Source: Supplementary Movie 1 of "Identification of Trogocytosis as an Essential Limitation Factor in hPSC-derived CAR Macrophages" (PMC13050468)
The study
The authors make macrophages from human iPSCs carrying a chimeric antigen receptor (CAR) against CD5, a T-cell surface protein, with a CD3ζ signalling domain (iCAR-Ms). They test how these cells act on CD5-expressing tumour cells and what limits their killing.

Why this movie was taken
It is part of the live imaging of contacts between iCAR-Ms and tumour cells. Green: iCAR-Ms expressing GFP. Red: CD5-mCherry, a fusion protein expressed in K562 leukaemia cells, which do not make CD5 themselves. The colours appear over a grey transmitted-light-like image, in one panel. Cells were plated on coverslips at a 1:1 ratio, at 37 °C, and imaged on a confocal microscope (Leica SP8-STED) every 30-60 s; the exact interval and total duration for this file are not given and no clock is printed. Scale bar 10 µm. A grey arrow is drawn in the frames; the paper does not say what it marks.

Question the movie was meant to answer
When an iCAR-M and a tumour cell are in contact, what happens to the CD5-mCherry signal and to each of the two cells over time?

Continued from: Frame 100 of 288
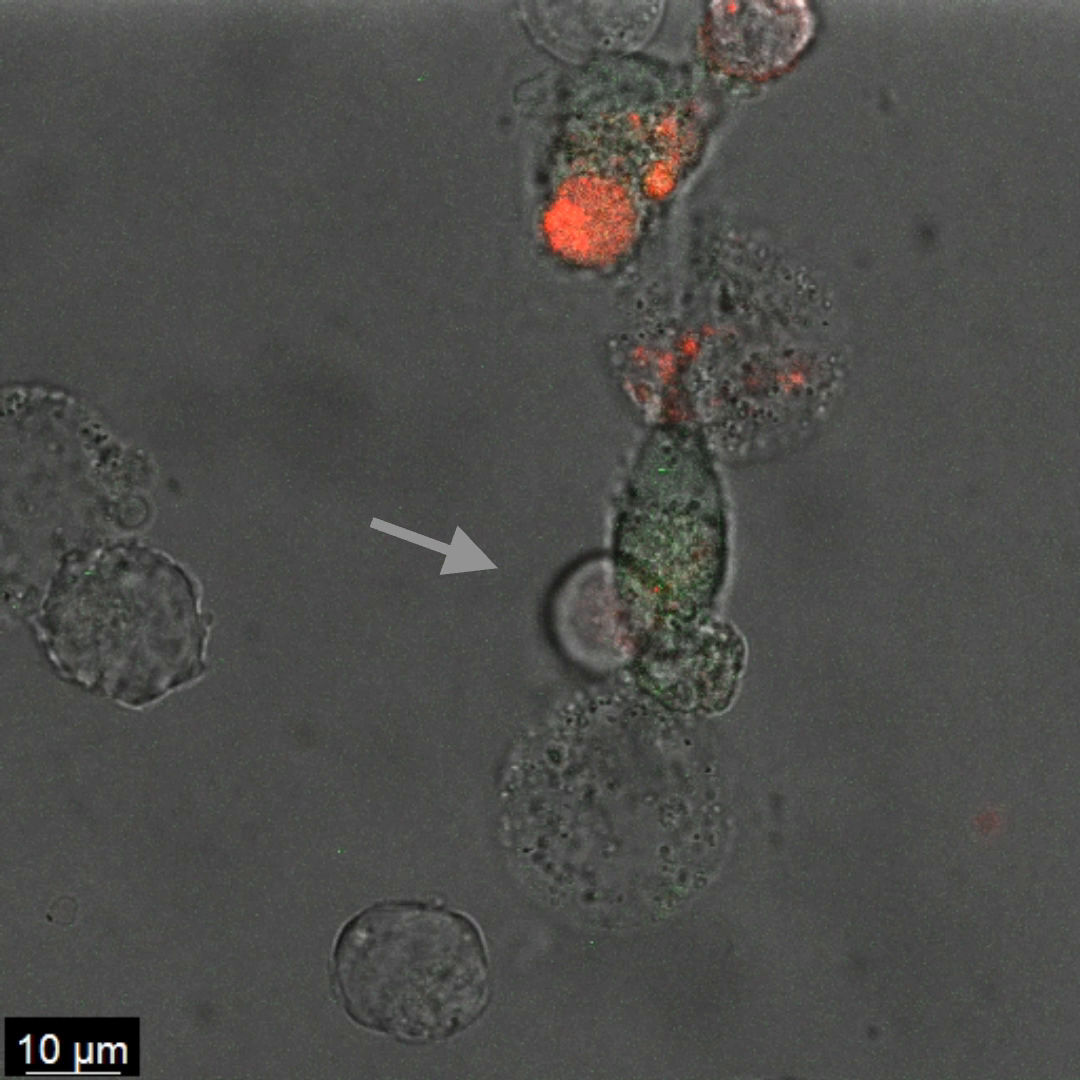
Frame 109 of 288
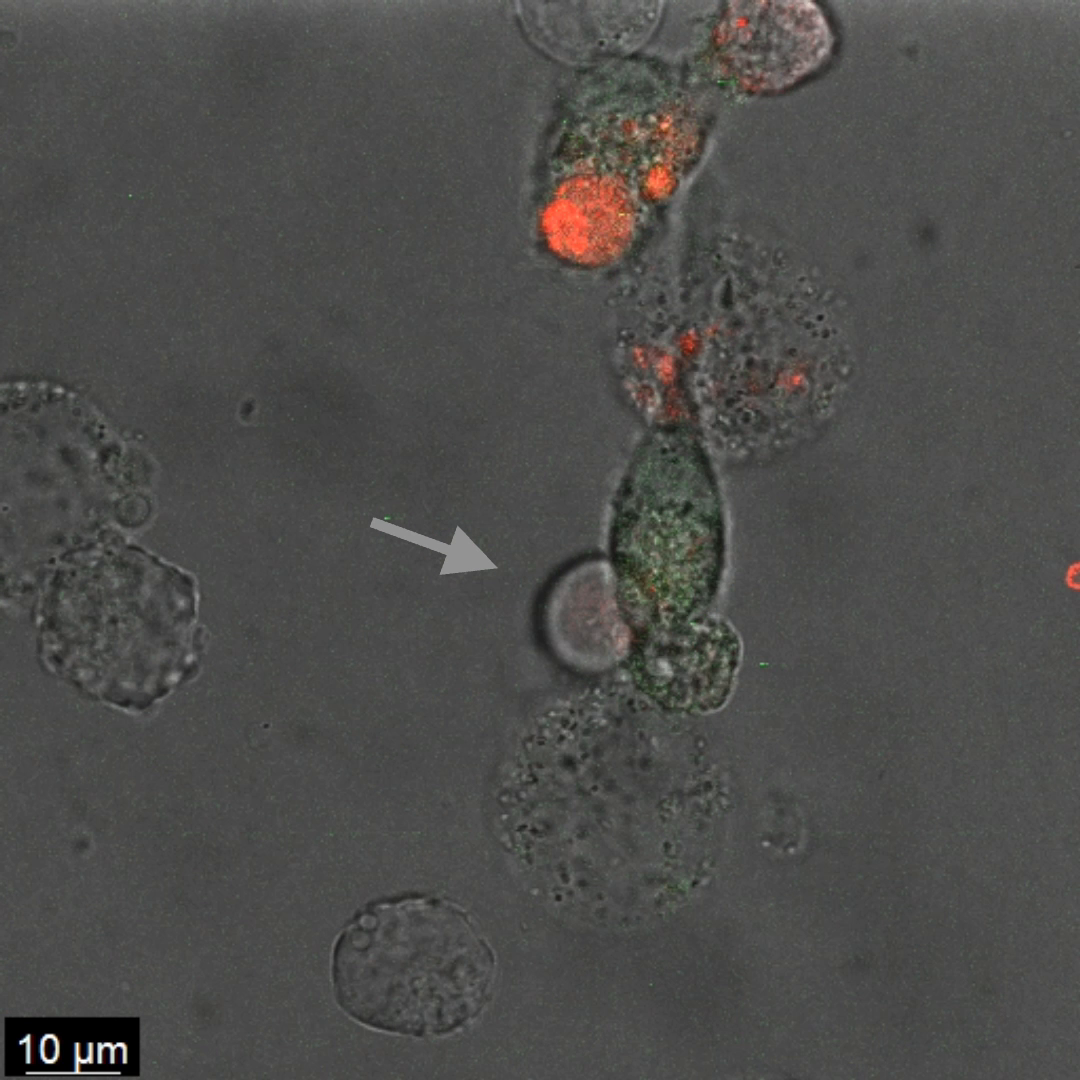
The K562 target slips slightly back out from the iCAR-M's edge while staying attached, so the overlap is not advancing engulfment. In this tenth independent view, its free side sits nearly 1 µm further out, more than the macrophage itself has shifted, and it is still round, smooth and uncupped. The curved boundary inside the macrophage is less distinct, supporting partial, reversible overlap.

CD5-mCherry is again visible as a small patch on the target's rim at the junction with the smaller GFP-positive lobe. Its return favours a tethered, antigen-rich contact and suggests that the earlier loss was a focus or tilt effect. The macrophage's specks are no brighter, so transfer is still unproven.

The prey-laden macrophage has withdrawn its clear protrusion, or it has left focus, while its mCherry body persists. The CD5-mCherry-positive cell beside it has moved 1–2 µm away, leaving mCherry puncta along its macrophage-facing side. These could be membrane tethers or nibbled fragments, but one view cannot show whether they have separated.

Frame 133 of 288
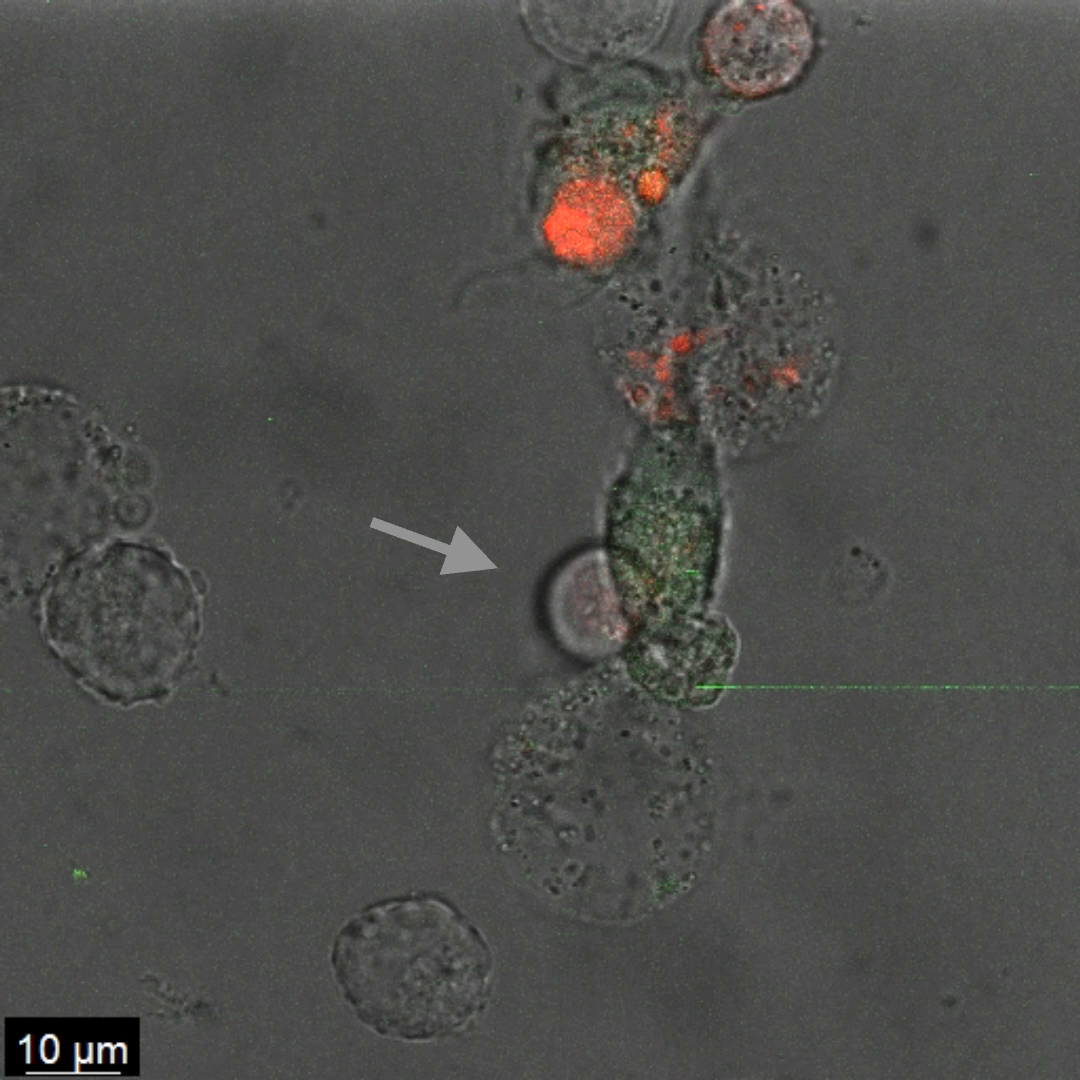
The iCAR-M still holds its K562 target without swallowing it. Over two more independent views the contact changes little, with the pair shifting less than 1 µm, the target's free side still smooth and uncupped, and faint CD5-mCherry persisting toward the junction. The macrophage's specks show no clear gain, so a stable CAR–CD5 tether still fits better than completed phagocytosis, and transfer stays unproven.

In the flat neighbour, one bright mCherry body stretches into a streak about 4 µm long, faint at first and then clearer. This is probably an endosome or phagosome pulled into a tubule along microtubules, as macrophages are known to do when sorting ingested material. The prey-laden macrophage puts out faint, thin extensions, first near its top and then beside the prey, probably filopodia or the edge of a thin lamella, while its mCherry body persists.

The CD5-mCherry-positive cell beside it rounds up, with its puncta now mostly within its outline. This weakens my earlier suggestion that fragments were left behind.

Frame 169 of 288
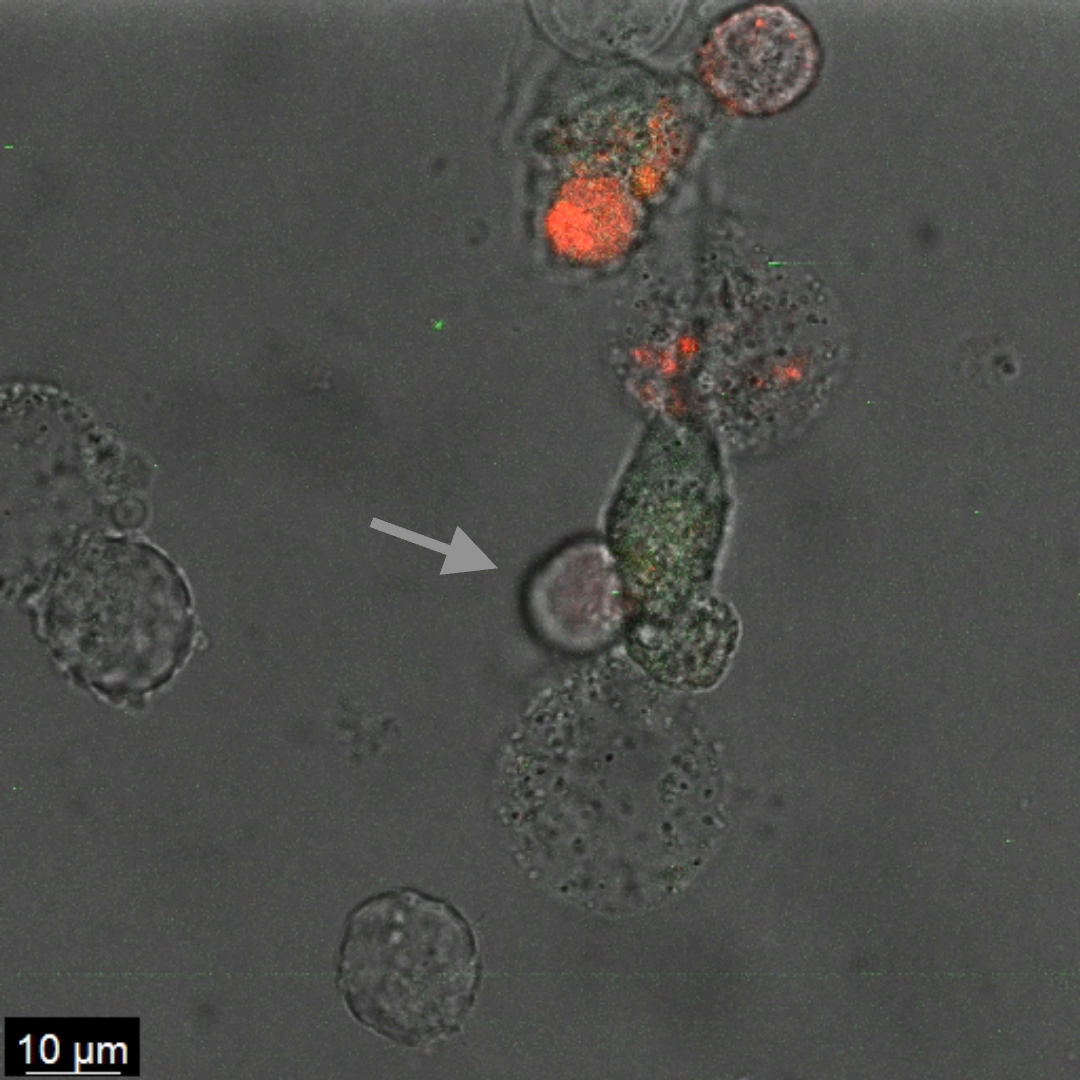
The K562 target backs out of its overlap with the iCAR-M but stays attached, now arguing against progressive engulfment. Over three more independent views, its free side moves 1-2 µm outward while the macrophage's near flank barely shifts, exposing more of a round, smooth cell that no cup encloses. Meanwhile the smaller GFP-positive lobe draws about 1-2 µm toward the macrophage body, probably by actomyosin shortening.

A CD5-mCherry patch stays at the junction and now straddles or lies just beyond the target's retreating edge. That fits a CAR-anchored membrane pinch under tension, and perhaps the start of trogocytosis, but no gap shows that it has broken free, and the macrophage's specks show no clear gain.

The flat neighbour's mCherry streak persists, then gives way to a compact body, so the presumed tubule has retracted or left focus. The prey-laden macrophage loses its extensions beside the prey and later raises a thin, curved, ruffle-like edge at its upper side, while its large mCherry body persists.

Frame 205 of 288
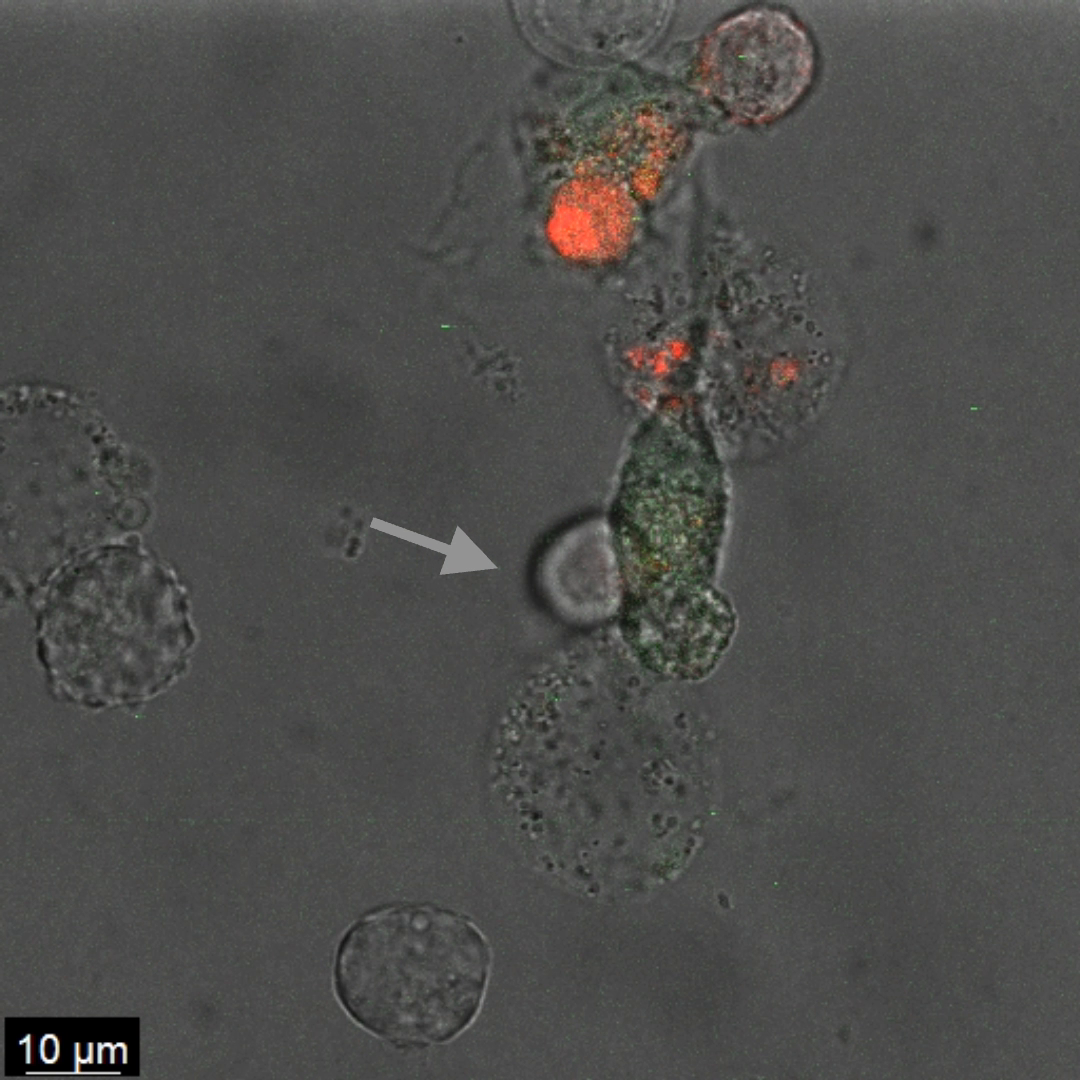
The K562 target first backs out a further 1 µm from the iCAR-M, then reverses and settles back against it by about 2 µm. Over these three independent views it also slides about 2 µm along the macrophage, and its exposed part ends as a D-shaped cap against a broad, nearly straight contact. The smaller GFP-positive lobe shifts about 1 µm with it toward the main body, consistent with actomyosin shortening or with a second cell being hauled along. No cup covers the target's free side, so the contact looks reversible rather than steadily phagocytic.

CD5-mCherry brightens across the target as it backs out, to a little over 40% of its first-image level, with bright internal puncta, and then fades almost completely as it settles back. The target had therefore kept CD5-mCherry that the optical plane was missing, so part of its earlier dimming came from tilt or focus rather than stripping. Orange specks persist inside the macrophage without a convincing gain, so trogocytosis remains possible but unproven.

Beside the prey-laden macrophage, a broad, thin, wavy-edged sheet appears, extending roughly 10 µm outward. It is probably an actin-driven lamella of that cell, whose large mCherry body persists.

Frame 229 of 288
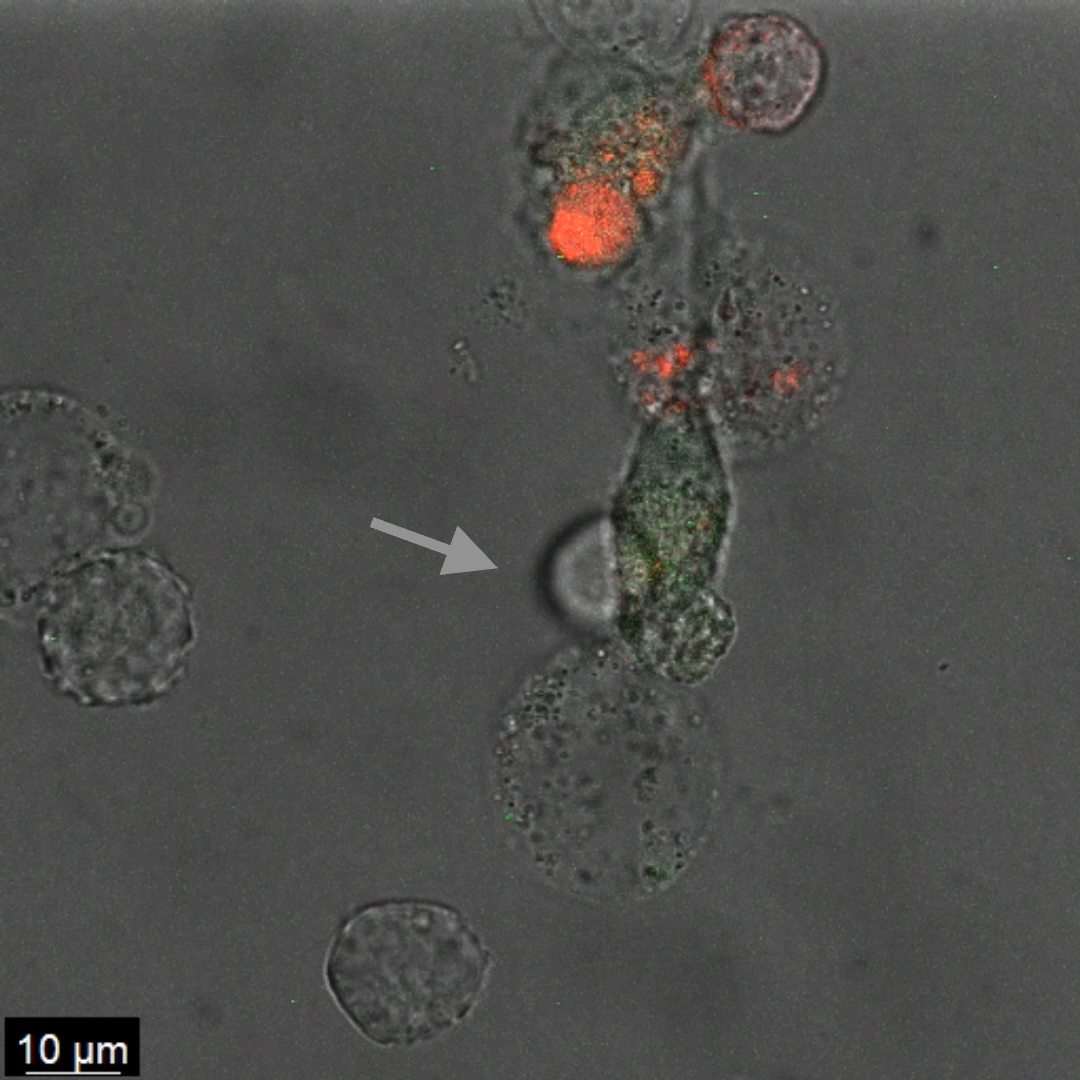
The iCAR-M and its K562 target overlap more again, with the target's exposed cap narrowing by about 1-1.5 µm over two more independent views while the macrophage barely moves. A dark oblique boundary just inside the macrophage is probably the target's hidden edge, consistent with CAR-anchored pulling or with the target sliding beneath or over it. No cup rises around the smooth free side. Because similar overlap reversed earlier, this is not yet progressive engulfment. CD5-mCherry remains barely visible in the target, and the macrophage's few orange specks show no convincing gain, so antigen transfer stays unproven.

The prey-laden macrophage loses its broad lamella by the first new view. A thin, curved edge then appears between it and the flat neighbour and is gone by the second, consistent with rapid actin remodelling, though its parent cell is uncertain. Its large mCherry body persists without visible breakdown. The neighbouring CD5-mCherry cell now shows stronger rim signal on its macrophage-facing side, possibly CAR-driven clustering, although tilt could also contribute.

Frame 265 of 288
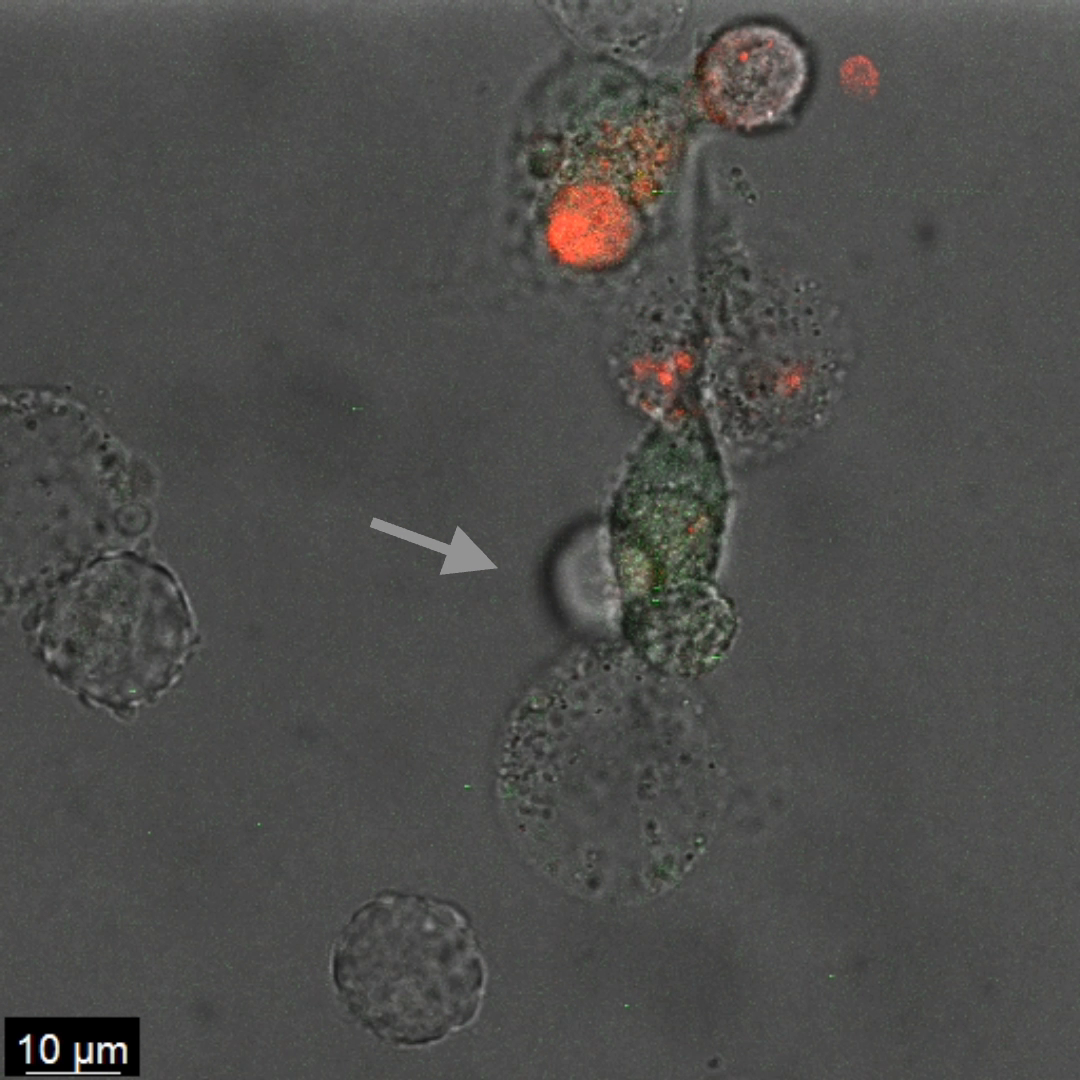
The iCAR-M still holds its K562 target without engulfing it. Over three more independent views the exposed cap barely changes, stays smooth and uncupped, and rests against the macrophage's flank, so the renewed overlap has levelled off. The cap now shows almost no CD5-mCherry, about 1-4% of its first-image level. This could mean antigen loss, but the cap's thick dark edge still allows it to lie out of the optical plane.

A pale, slightly yellowish area about 4 µm wide just inside the contact looks more distinct. It carries about twice the mCherry of the granular cytoplasm beside it but only slightly more GFP, so overlying macrophage cytoplasm alone explains it poorly. It could be a compartment holding transferred CD5-mCherry, CD5 on the target's hidden contact face, or autofluorescent vesicles. The orange specks rearrange without a clear gain, so transfer remains unproven.

The prey-laden macrophage, or its flat neighbour, briefly extends another thin, wavy-edged membrane, seen in one view and gone in the next. This repeats the earlier lamella, probably through rapid actin assembly and retraction. The large mCherry body persists.

The neighbouring CD5-mCherry cell remains attached through its mCherry-rich side. Beyond its far side, a separate mCherry-positive body about 4 µm wide appears in the last view. It may be a released vesicle, a cell fragment or the tip of an out-of-focus cell; its origin was not seen, so it is not evidence of killing.

